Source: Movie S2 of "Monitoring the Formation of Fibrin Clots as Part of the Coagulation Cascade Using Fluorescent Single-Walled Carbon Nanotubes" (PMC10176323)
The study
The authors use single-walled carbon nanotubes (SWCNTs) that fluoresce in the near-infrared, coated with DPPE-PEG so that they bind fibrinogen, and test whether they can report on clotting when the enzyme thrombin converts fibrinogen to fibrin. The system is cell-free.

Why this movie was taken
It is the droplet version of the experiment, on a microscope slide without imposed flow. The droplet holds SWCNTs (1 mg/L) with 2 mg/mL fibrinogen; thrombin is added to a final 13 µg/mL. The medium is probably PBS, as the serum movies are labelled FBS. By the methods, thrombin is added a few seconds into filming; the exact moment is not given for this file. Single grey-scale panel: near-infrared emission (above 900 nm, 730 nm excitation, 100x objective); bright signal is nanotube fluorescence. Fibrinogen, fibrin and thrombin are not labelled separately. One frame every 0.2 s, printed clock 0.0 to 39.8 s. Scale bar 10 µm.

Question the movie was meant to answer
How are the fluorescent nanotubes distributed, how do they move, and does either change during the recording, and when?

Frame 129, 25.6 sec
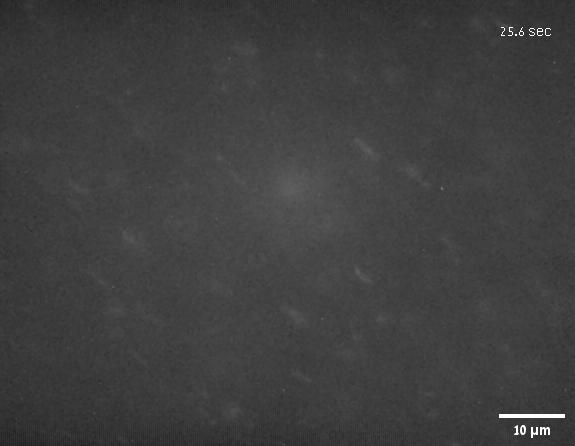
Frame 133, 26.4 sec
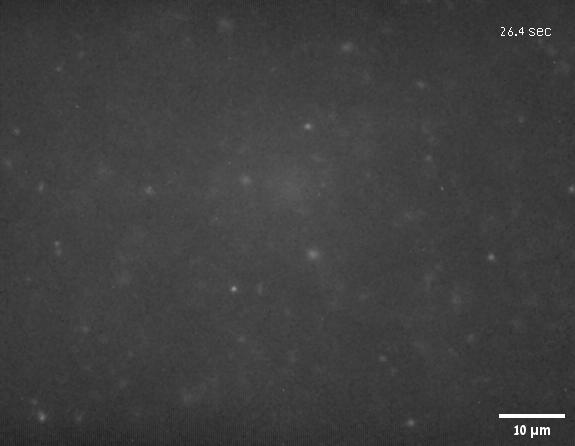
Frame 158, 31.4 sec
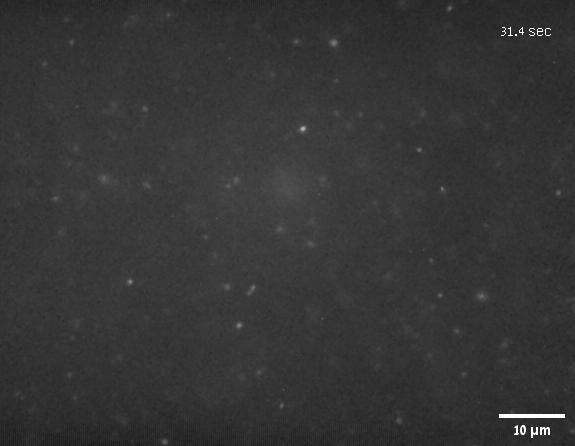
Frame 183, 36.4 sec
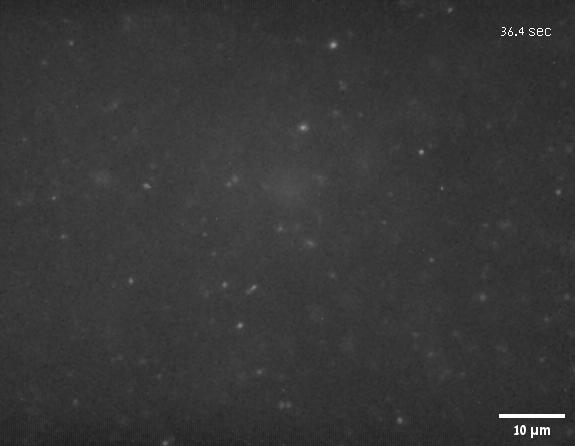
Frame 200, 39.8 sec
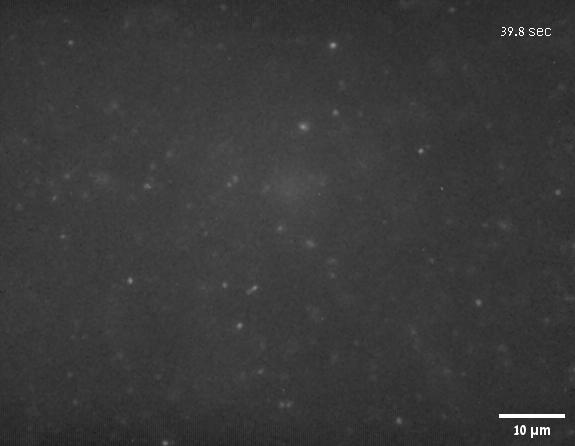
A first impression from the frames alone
Possible discrete rearrangement of the tether network near 32 s, instead of purely smooth tightening. Three held tubes change state within about 1–2 s. By eye, the compact tube shifts about 1 µm from 30.6 to 31.8 s and is back near its old site by 32.8 s. The elongated tube keeps its centre, but its axis is steep through 31.8 s and roughly 20° flatter from 32.8 s to the end. The bright tube dims at 31.8 s and is missing at 32.8 s, while other held tubes do not move, so a stage shift is unlikely. Afterwards all three are steadier. The notes described gradual stiffening. A different reading is that part of it comes as local slip-and-lock events, as when a strut is added, bundles or lets go in a young fibrin gel. Fibrin is unseen, the sheets sample sparsely, and I picked the coincidence after looking, so independent thermal excursions remain possible.

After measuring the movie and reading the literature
No shared gel slip among trapped nanotubes
As a fibrin gel forms, trapped nanotubes jiggle less and less; three that seemed to shift together near 32 s changed at different times, and no shared burst was found, though single tubes may settle abruptly on their own.

When thrombin turns fibrinogen into fibrin, nanotubes that wandered freely become caught. Here thrombin arrives at 25 s; a second or two of sweeping flow follows, then tubes jiggle about fixed homes. The first reader asked whether part of the tightening comes as a shared slip near 32 s, because three tubes seemed to change together.

Followed in every frame, the three stories come apart. The compact tube does travel about 1 µm and return by frame 164. The bright tube fades from frame 159, is faint rather than gone at 164-165, and returns by 170-171 close to its old place. As the tubes are said not to blink, it probably moved out of focus. The elongated tube does not swing once and stay: it wobbles between 20° and 58°, is steep again at 166-170 and quietens only at 171-172, near 34 s. One of three changes is as described, one partly, one not.

The other tubes give no sign of a shared event. Change points fall in frames 158-166 in 4 of 27 tubes, where smooth models give 6-8. In 34 tubes, large events in 158-165 number 12 against 11.2 expected. Steps are not synchronous (p=0.957) and are uncorrelated between tubes at all distances. The test would usually see nine tubes moving together and usually miss three, so a three-tube slip is judged unlikely from the differing times, not excluded.

How each single tube tightens is less clear than I first wrote. The population median falls steadily. But 18 of 27 tubes fit a step better than an exponential decline, more than smooth simulations gave, and the rod's step was not matched in 60 simulations. Allowing a plateau and runs of correlated noise, the count is ordinary (17 of 27 against 16.8, P=0.52), though strong cases are slightly too many (7 against 4.6, P=0.04). In the 14 bright, isolated tubes neither count stands out. Several strong cases are faint spots where the tracker may have switched. Abrupt capture of individual tubes at scattered times therefore remains open.

In the same-recipe movie S5, at one frame a second, single tubes also wander or dim at assorted times while the median step falls; synchrony could not be tested.

So the proposed joint rearrangement is not supported. What is seen is uncoordinated motion in a gel that tightens; fibrin is unlabelled, so the cause is inference. The source paper reports the slowing, with settled tubes and population averages only. Faster imaging with labelled fibrin would tell gradual tightening from individual capture.

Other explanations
1. Coordinated local slip-and-lock near 32 s: about 5%. For: compact excursion and bright dimming overlap at 159-163; three-tube events are below the test's reach. Against: rod settles at 171-172; compact-bright step correlation 0.18 and 0.01 at 154-166; no event excess.
2. Among uncoordinated accounts, abrupt capture of single tubes at scattered times versus gradual tightening: undecided, roughly one in four for genuine abrupt capture in some tubes. For: checks as above; rod at 171-172. Against: the excess of step-favouring tubes vanishes with a plateau model and block-resampled noise (P=0.52) and is not significant in bright isolated tubes. Of 7 strong cases, 5 are faint or track-prone tubes or have change points near the end (frames 179-195, one of them upward); 2 are bright and isolated ([127,303], the bright tube itself, and [260,431]). The bright tube's step at frame 173 may only mark its return to focus.
3. Stage or focus shift: under 2%; drift about 0.5 px and the lower tube stays bright.
4. Codec, repeated frames or bleaching: under 1%; frame differences 2.0-2.3 across 154-171, flat mean brightness, bright tube recovers.

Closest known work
Nearest: PMC10176323 (source, opened): same movie, gradual slowing of tubes. What is left: per-tube excursions and angle during the settling seconds, which it does not treat, and which I do not show to be more than ordinary motion in a young gel.
PMC11492180 (opened at passages): review restating this slowing in fibrin.
PMC9706665 (opened at passages): nanotubes in self-assembling peptide hydrogels still diffuse at 5 h and appear immobile by 24 h; other gel and timescale.
PMC8587450 (opened at passages): intermittent release of internal stress discussed for aging gels; same idea as the proposal, but alginate and light scattering.
PMC8668889 (opened at passages): tracked protein microparticles bind irreversibly as a gel forms; relevant to abrupt capture, other system and scale.
PMC3100350 (search abstract only): active microrheology in strained fibrin.
No paper found in 10 searches describes discrete nanotube rearrangement in forming fibrin.

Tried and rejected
(a) First event-synchrony test: p=0.018 near frame 153; rejected because detections piled up at the window edge (155) and the shift null ignored the declining rate; its power of 1.0 was invalid. Redone: global p=0.82 and 0.27.
(b) My first wording, smooth tightening of each tube, was too strong: the calibration in a check went against it and a check only partly restored it. Withdrawn.
(c) Compact-rod x-step correlation 0.63, 0.61 with an independent localiser, but 4th of 600 pair-axes by Spearman, and no general near-pair correlation. Kept as a lead.
(d) Tube d235's large s.d. in a check is a switch between adjacent spots.
(e) S3 and S4 at 1 Hz: 11 tubes each, not used.

